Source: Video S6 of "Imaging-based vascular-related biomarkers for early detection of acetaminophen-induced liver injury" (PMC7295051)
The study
The authors examine how an overdose of acetaminophen (APAP) affects endothelial cells and the small vessels of the liver, using cultured human endothelial cells and mice.

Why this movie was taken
It is one of a set of tube-formation assays in which two kinds of endothelial cell are mixed and seeded on a layer of Matrigel, without APAP or with 20 or 40 mM. By the supplement's list and the file order, this one is the 40 mM condition with HUVECs (human umbilical vein endothelial cells); no label in the frames confirms the dose. Green: human endothelial colony forming cells (ECFCs) expressing GFP. Red: HUVECs stained with CellTracker Red CMTPX, stated to be APAP-treated. Yellow is where the two signals overlap. Single panel, live fluorescence microscopy (Olympus IX81) at 37 °C and 5% CO2, one frame every 30 min up to 12 h (25 frames). No clock or scale bar is visible in the frames.

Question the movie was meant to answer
How do the two cell populations arrange themselves over 12 h on Matrigel at this APAP dose, and do they form vessel-like networks?

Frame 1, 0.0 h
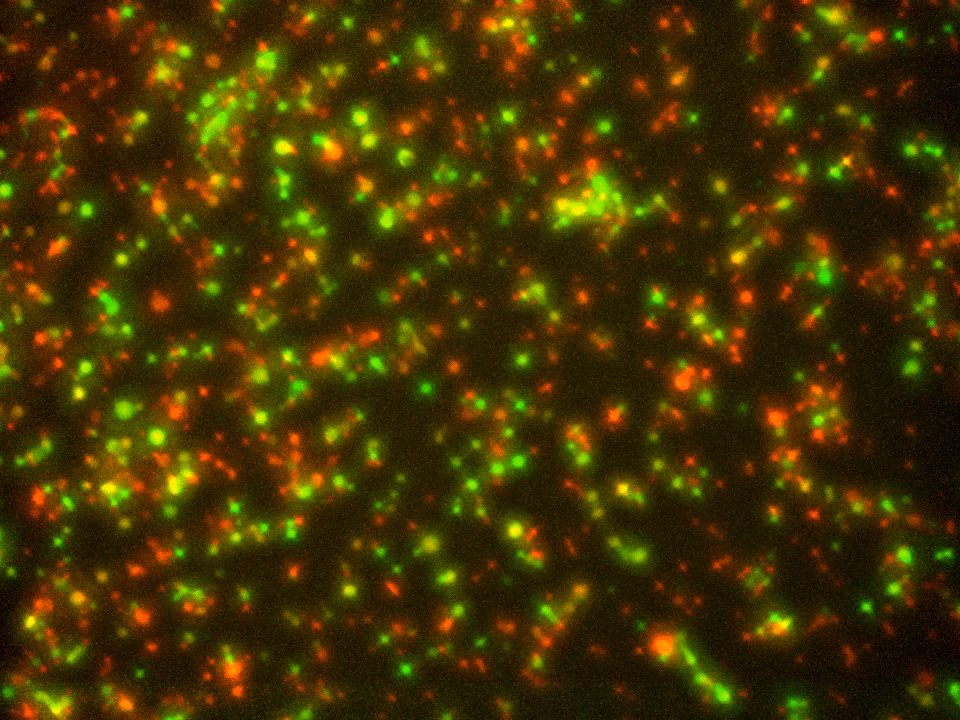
Two human endothelial populations have just been mixed on Matrigel, a laminin- and collagen IV-rich basement-membrane gel: ECFCs, proliferative progenitors marked by GFP, and mature HUVECs loaded with CellTracker Red. On such gels, healthy endothelial cells typically attach through integrins, spread and pull on the matrix with actomyosin. Neighbours then align along the tensed gel and join through VE-cadherin into cords enclosing cell-free meshes, usually within hours. The experiment asks whether that programme survives 40 mM APAP (dose inferred from file order), and whether the ECFCs can recruit drug-exposed HUVECs or must build without them. In hepatocytes, APAP's metabolite NAPQI depletes glutathione and damages mitochondria; how far HUVECs do this themselves is uncertain.

At 0 h the cells are largely unorganised. Both populations are intermingled, mostly as rounded single cells or small mixed clumps, with no continuous network. Short files, including an ECFC-rich strand ending in a HUVEC-rich clump, hint at early alignment, but could equally reflect uneven seeding. Many HUVECs are small and compact, which fits either cells not yet spread or injured ones; retained dye does not prove viability. Signal overlap probably comes mainly from cells stacked or touching out of focus, so it cannot be read as fusion or uptake.

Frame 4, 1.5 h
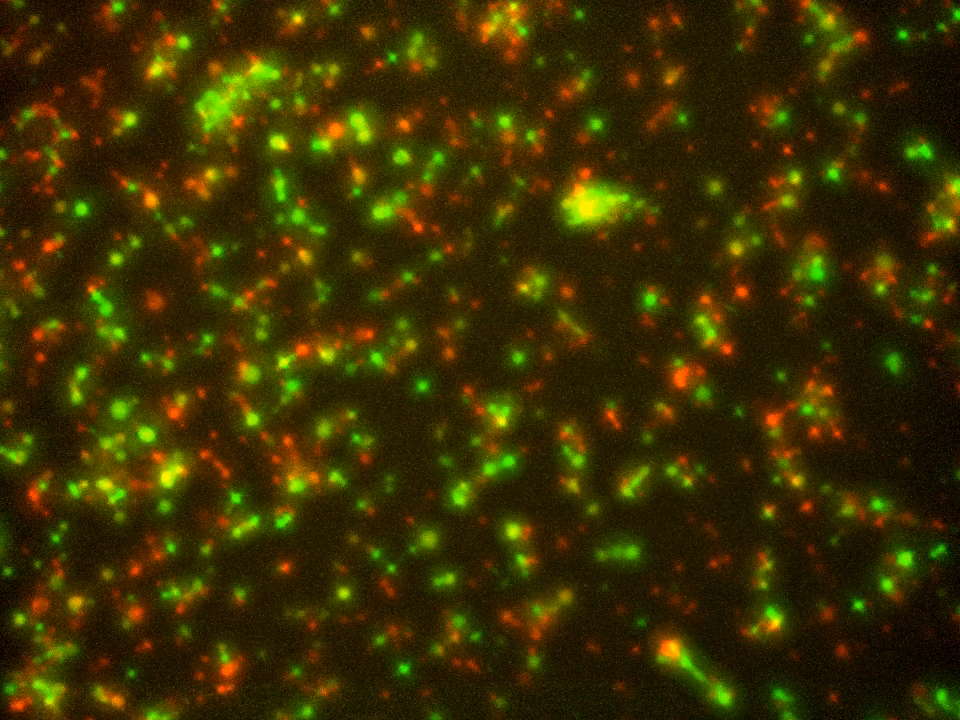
The cells are now pulling themselves together, but locally: contraction and cohesion are producing compact clumps faster than spreading is producing cords. The large mixed, ECFC-rich cluster draws in from a loose group to a dense mass, mostly within the first hour, while smaller groups below it gather more gradually. This pace fits cadherin-mediated adhesion plus actomyosin tension, transmitted directly or through the gel, so at least some cells probably remain contractile. The stronger overlap there is best explained by cells stacking as they compact.

The ECFC strand joined to the HUVEC-rich clump persists and its middle thins between thicker ends, as a bridge under tension would. That favours a real cell connection over chance seeding. A few cells also elongate or show fine processes by 1 h.

Most HUVECs and many ECFCs, however, stay rounded and nearly in place, and no closed meshes exist. The HUVECs also become fewer to the eye: distinct CellTracker spots fall by about a fifth. Clumping, bleaching, dye loss or death could each do this, and the companion untreated HUVEC movie (identified by file order) loses a similar share, so it does not point to APAP. Drug-impaired spreading is possible, but simple early timing explains the picture equally well.

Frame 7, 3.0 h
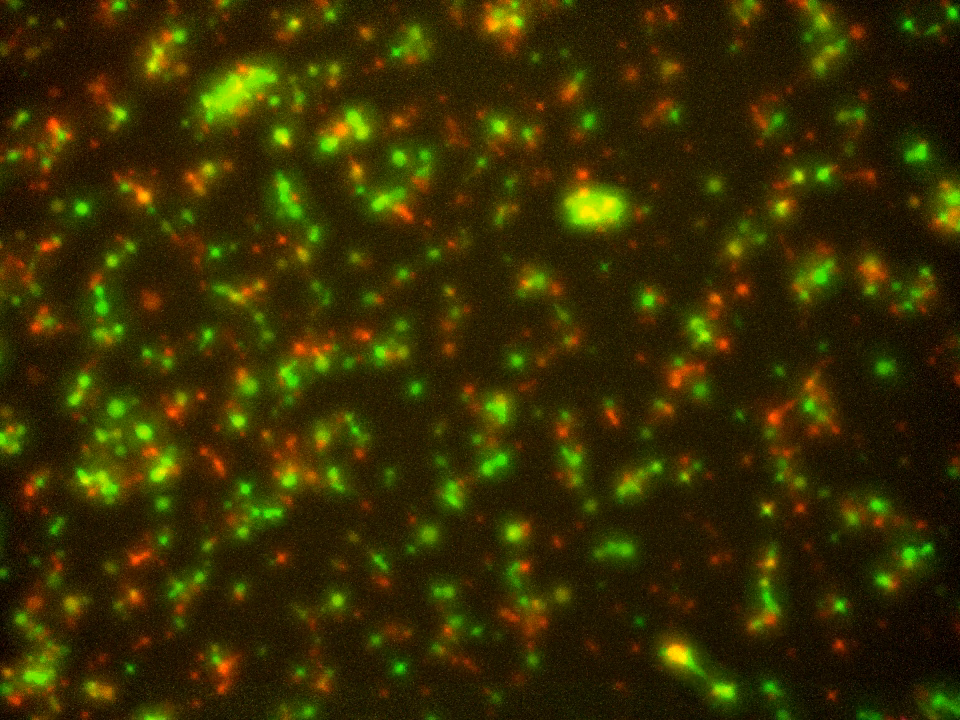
The cells keep condensing into separate islands, with a few short cords forming between neighbours. The large mixed cluster rounds up from a tapered mass into a smooth oval, and the elongated ECFC-rich patch tightens into a dense rod. This is how cohesive cells behave when cell-cell adhesion and cortical tension outweigh spreading on the gel.

True bridging is local and mostly ECFC-led. Near the bridged pair, two mixed groups become linked by an ECFC-rich segment by 3 h, and elsewhere an ECFC pair moves over to join neighbours in a short chain. The tensed bridge shortens and thins as its HUVEC-rich end shifts toward its partner and gains GFP overlap, probably because ECFCs are moving onto that clump. HUVECs take a fuller part on the right of the field, where mixed and HUVEC-rich clumps tighten along a long, interrupted file. Its clumps line up without yet touching, so it is alignment rather than a cord.

Most other cells remain rounded and nearly stationary, and no closed mesh exists. Early timing is becoming a weaker explanation, but APAP is not the obvious one: by this time the companion untreated HUVEC field (identified by file order) is also clumpy rather than networked.

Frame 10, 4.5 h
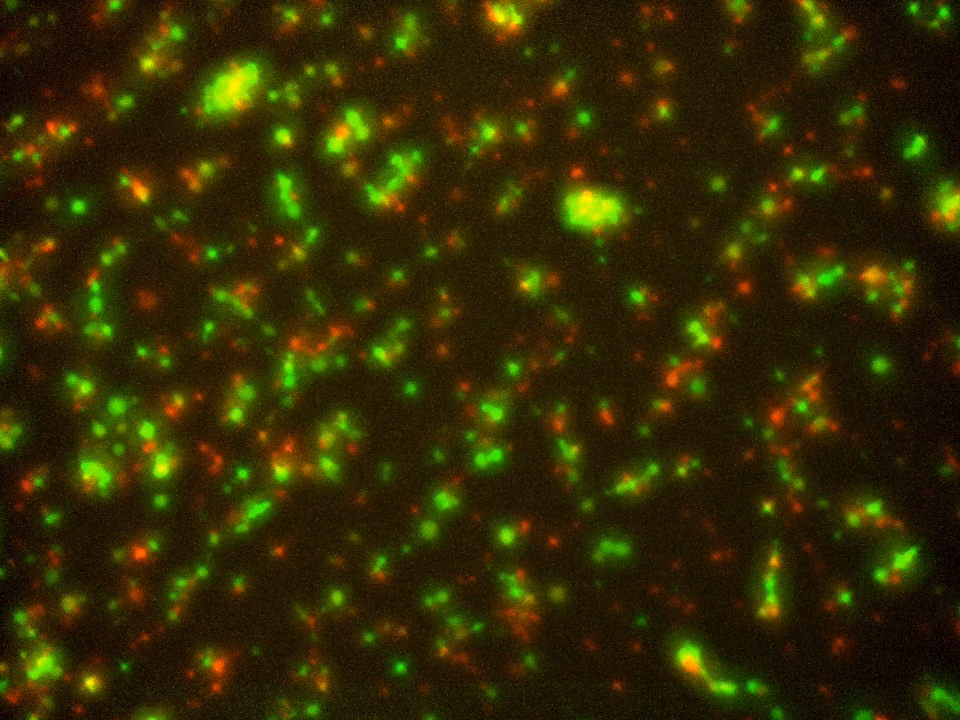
The ECFCs are still contractile, but they mostly use that tension to draw neighbours into short, thick rods and clumps rather than to hold long cords. North of the field's centre-left, separate ECFCs close ranks from 3.5 h and by 4.5 h form one continuous rod, with HUVECs mainly along its edge. Cadherin adhesion between the ECFCs probably drives this zippering.

The tensed bridge gives way to condensation: its two ends draw together into a short, thick band, and the next ECFC comes close enough to extend it. The mixed cord above it also shortens, while the older dense rod rounds toward an oval. HUVECs do join in, as a HUVEC-rich group merges with a neighbouring mixed group and a few others close a gap between them, though they may be towed rather than crawling.

Not every alignment collapses: the mixed file on the right keeps its length, with gaps still between its clumps. Many single cells of both types barely move, and no closed mesh forms. In most groups tension seems to outpace cord extension. The companion untreated HUVEC field (identified by file order) is likewise breaking into thick clumps by 4.5 h, so this behaviour need not be an APAP effect.

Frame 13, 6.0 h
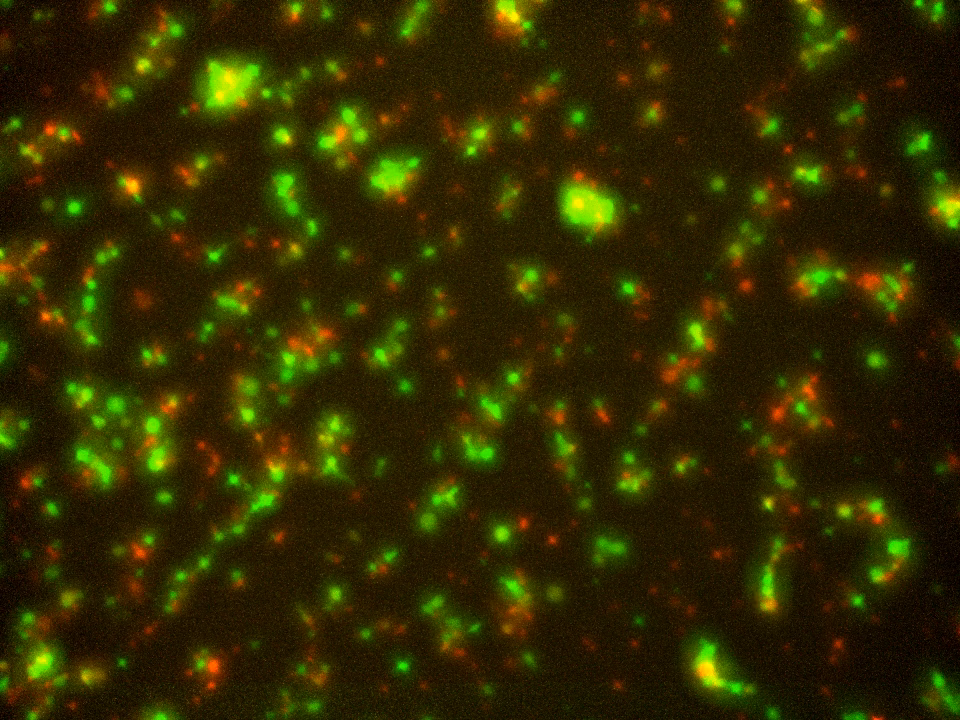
The ECFCs now do two opposite things: most groups still collapse into clumps, but some chains hold or lengthen. The rod that had zippered together by 4.5 h folds into a dense oval, mostly within the first hour, and a nearby elongated mixed group rounds up. The old tensed bridge keeps shortening into its thick end. Such rods probably collapse because tension along them is not balanced by firm anchorage to the gel or to neighbours.

Toward the lower left, ECFCs space out between a HUVEC-rich group and a lower ECFC file, closing the gap by about 5.5 h into the longest continuous ECFC cord so far, about a fifth of the field's width. It is still beaded, with little spreading, and attachment at its two ends probably keeps it extended. Near the left edge, another ECFC chain with HUVECs in it straightens at its lower end instead of shortening. At lower right, two mixed groups join into an arc. The longer mixed file on the right persists, but with gaps.

HUVECs mostly sit at nodes and edges of the ECFC chains; one HUVEC-rich file is gathered against ECFCs. No mesh has closed.

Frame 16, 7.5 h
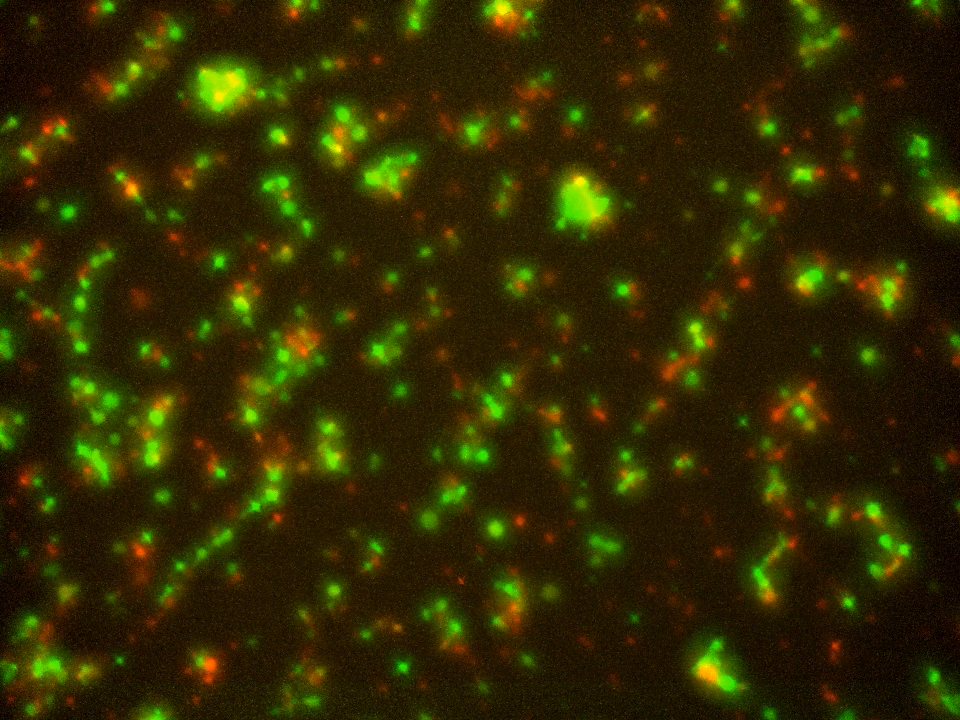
ECFCs are now joining existing clusters into a longer chain, while unanchored groups keep compacting. In the centre-left, ECFCs below a HUVEC-rich clump gather toward the next mixed group and close the gap by about 7 h. This short band points toward the node at the top of the long lower-left cord, although the contact there is still thin and uncertain. HUVECs at the band's far end draw into a tighter cap, so they hold or follow the chain rather than form most of its length.

The long cord survives but is weakening. From 7 h its ECFCs move off to either side of a stretch below the upper node, some onto the node and some into the lower chain, leaving only a faint GFP strand between them. That is how a cord under tension necks when its cells pull toward opposite ends, so attachment at both ends does not make it stable.

Elsewhere, a neighbouring elongated mixed group shortens into a clump, and the large lower-right cluster pulls in most of its tail. The rod above it bends into an elbow, probably under uneven tension. Collapse is not always final: the oval that formed by 6 h loosens into a wedge, so its cells can still rearrange. Many single cells barely move, and no mesh has closed.

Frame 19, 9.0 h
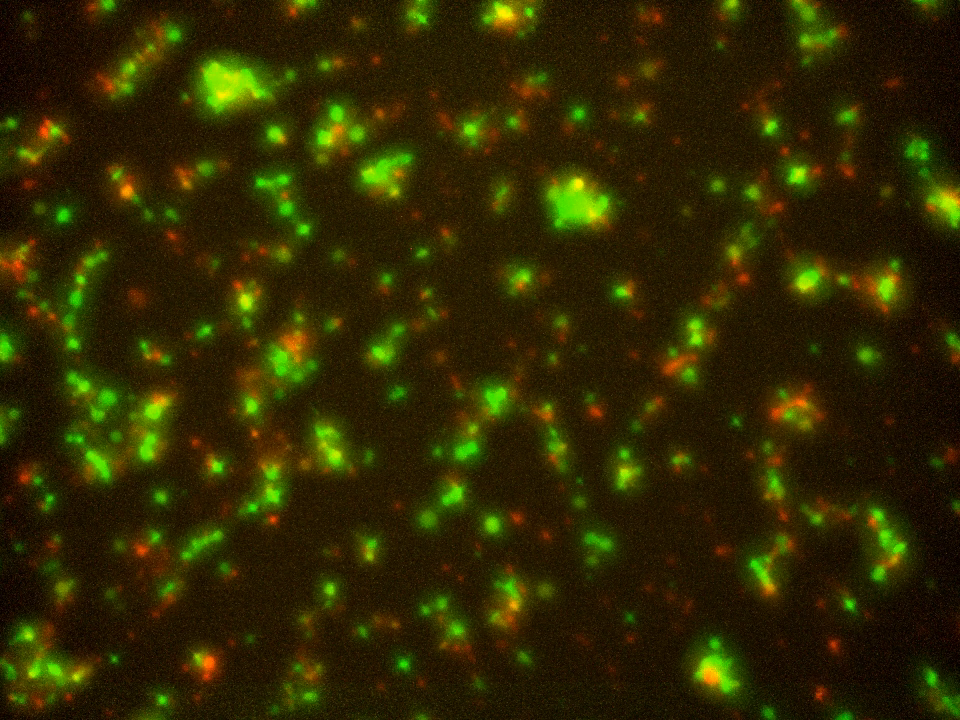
Two of the longer ECFC connections now fail, and their cells pull back into clumps. The long lower-left cord is held at 8 h only by the faint strand below its upper node, and by 8.5 h that strand is gone. The freed ECFCs shorten into a separate rod and also draw away from the cells below, as a tensed chain would after losing a junction. Over the same half hour the centre-left band opens, and its ECFCs gather against the HUVEC-rich clump, leaving mainly faint HUVECs in the gap. Weak contacts between poorly spread cells probably gave way, but drug injury is not required: without drug, long narrow clusters on Matrigel also break and retract (PMC6834294).

Other chains hold: the beaded ECFC chain near the left edge and the interrupted mixed file on the right both persist.

Between that left chain and the centre-left groups, a bright single ECFC abruptly loses most of its GFP between 8.5 and 9 h, leaving a faint remnant. That fits membrane rupture and leakage, although detachment is possible.

Some linking continues. At lower right, a small mixed group stretches between the arc and the neighbouring chain, with HUVECs in its span. In the centre, a HUVEC-tipped mixed limb leans toward an ECFC clump. The large upper-left cluster takes in adjacent ECFCs. No mesh has closed.

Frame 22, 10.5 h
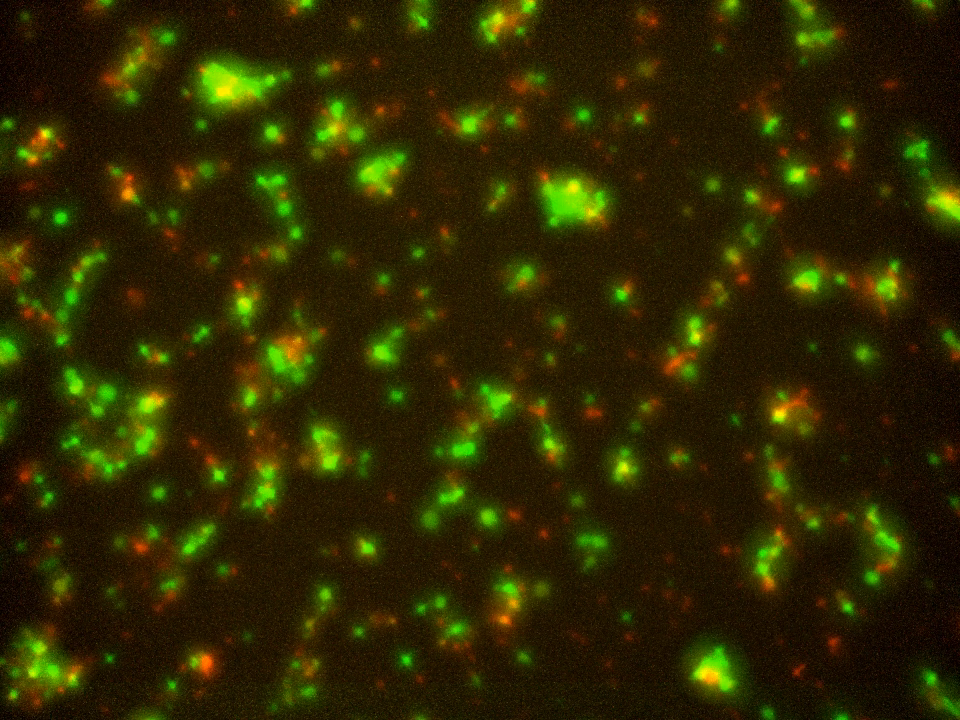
The break in the long lower-left cord is becoming permanent, because the ECFCs on both sides retract instead of reconnecting. The upper node pulls in its trailing ECFCs by about 10 h, and the freed rod shortens and thickens, so the gap widens. This fits actomyosin contraction continuing after the junction failed: these cells can still pull but do not re-extend across the gel. The loose mixed group in the lower-left corner also draws into a rounder clump.

Contraction can still build connections over short distances. In the neighbouring ECFC-rich group to the left, a straight rod bends, spreads and curves toward the mixed cells beside it by 10.5 h. Together they form a U-shaped arc, but it stays open on one side and has cells inside, so it is not yet a mesh. The large upper-left cluster gains a tapered extension to a nearby ECFC.

HUVECs remain mostly at edges and in gaps, and many single cells barely move. The lower-right link is still thin and patchy, so last interval's linking has not matured into a firm cord.

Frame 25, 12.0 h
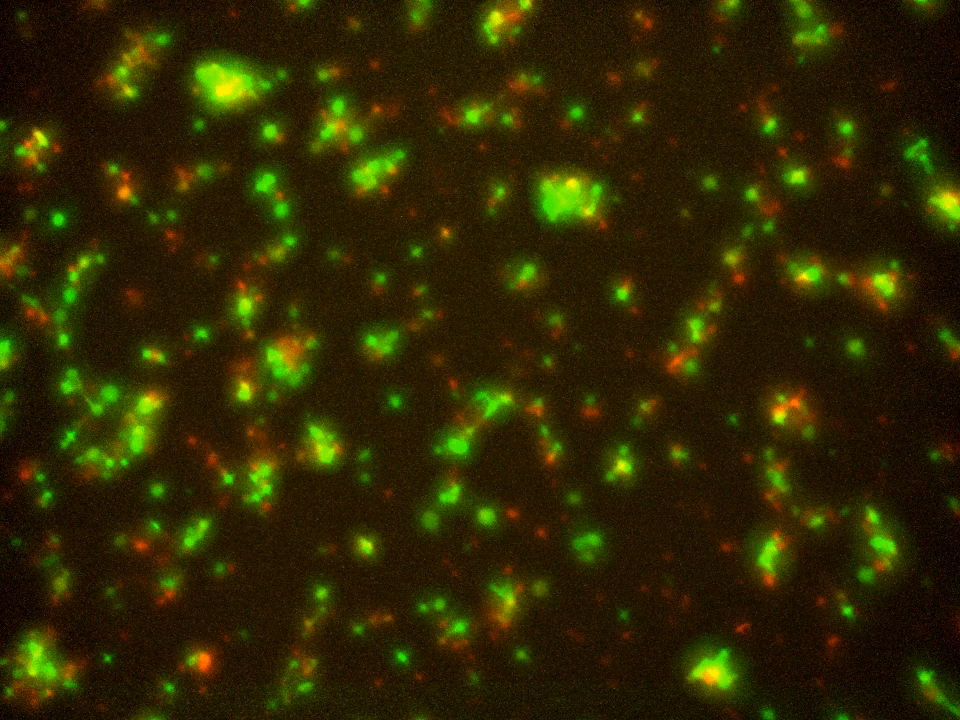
Over the final 1.5 h the cells keep pulling inward over short distances, and the culture ends as islands and beaded files rather than a vessel-like network. The clearest contraction is at lower right, where the elbowed ECFC rod straightens and condenses into a compact bar, drawing away from the chain above it. An ECFC-rich group in the centre-left loses its tail and rounds up by about 11.5 h. In the centre, the lower ECFC pair of a bridged group condenses by 12 h, still joined to its partner through a mixed span, while that partner spreads sideways toward the HUVEC-tipped limb, a small extension amid the contraction. Above the centre-left node, an ECFC at the end of a short chain moves onto a mixed group, but a gap opens behind it, so one contact is gained as another weakens.

The cells in the lower-right link gather into a small node without bridging firmly to the arc, and the U-shaped arc stays open despite fine processes at its upper end. The left-edge chain and the right-hand file persist.

Both populations remain intermingled, with ECFCs forming most cores. Adhesion and contractility probably persist while spreading and stable junctions fall short. Drug injury could do this, but the companion untreated HUVEC field (identified by file order) also ends without a network, so the outcome cannot be assigned to APAP.

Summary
Endothelial cells on Matrigel build networks by anchoring, pulling on the gel and neighbours, and holding tension through stable junctions. Here mixed ECFCs and HUVECs kept pulling but rarely kept long connections. At 0 h they were mostly rounded singles and small groups. By 3 h the large mixed cluster had condensed into a smooth oval, with short cords elsewhere and one long, interrupted mixed file on the right. From 3.5 to 6 h, ECFCs zippered into a rod that then collapsed into a clump, while another ECFC chain closed into the longest continuous cord by about 5.5 h. That cord necked from 7 h, parted by 8.5 h and did not re-form; its ECFCs retracted on both sides. The centre-left band opened in the same half hour. The right-hand file and a left-edge chain lasted to 12 h, beside islands and an open U-shaped arc. The likely mechanism is cohesion and actomyosin tension exceeding anchorage and junction strength. HUVECs mostly joined at edges and nodes of ECFC chains, perhaps passively.

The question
This movie answers the descriptive question clearly for this field: the two populations stay intermingled, ECFCs form most cores and chains, and no vessel-like network forms. The 3 h frame shows early islands, 6 h the best cord, 9 h its break, and 12 h isolated clumps with no closed mesh. It does not show what APAP does. By file order, the companion untreated HUVEC movie also ends as clumps without a network, and the 20 mM movie has the longest cords of the three. At 12 h the longest connected structure spans roughly a fifth of the field here, a third untreated and a half at 20 mM, but those two fields began with a dense band of cells. The untreated SK-HEP-1 movie does form a network. Seeding may matter most: below a threshold density, cells on Matrigel form isolated clusters even without drug (PMC6834294). Gel quality, batch and single fields remain open too. Nor can the movie tell whether ECFCs rescue HUVECs, because HUVEC movement into clumps may be towing and viability was not measured.

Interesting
1. ECFCs gather around a HUVEC-rich core. The bridged pair near the bottom begins with a HUVEC-rich end and an ECFC strand; by 9 to 12 h ECFCs largely surround that core. In the centre-left clump, though, the two stay side by side. This could reflect differential adhesion or a HUVEC-derived attractant. The rearrangement is fairly clear in the first group, its cause is not. Confocal stacks, VE-cadherin blockade and swapped dyes would test it.

2. Compaction partly reverses. The large cluster, smooth at 3 h, becomes lumpier by 9 to 12 h, though its bright area grows by less than a tenth; another oval loosens after 6 h. Cells may be regaining motility, or cohesion may be weakening as some die. Moderately sure of the change, unsure of the cause. Viability dyes and three-dimensional tracking would separate these.

3. Scattered HUVEC signal becomes sparser and fainter, fastest in the first 3 h: distinct spots fall by about 55% over 12 h. They fall about as much in the untreated and 20 mM HUVEC movies, so this is not specific to 40 mM APAP. Recruitment into clumps, bleaching, dye loss or death could each contribute. A genetic HUVEC label, a death dye and unexposed bleaching controls would distinguish them.

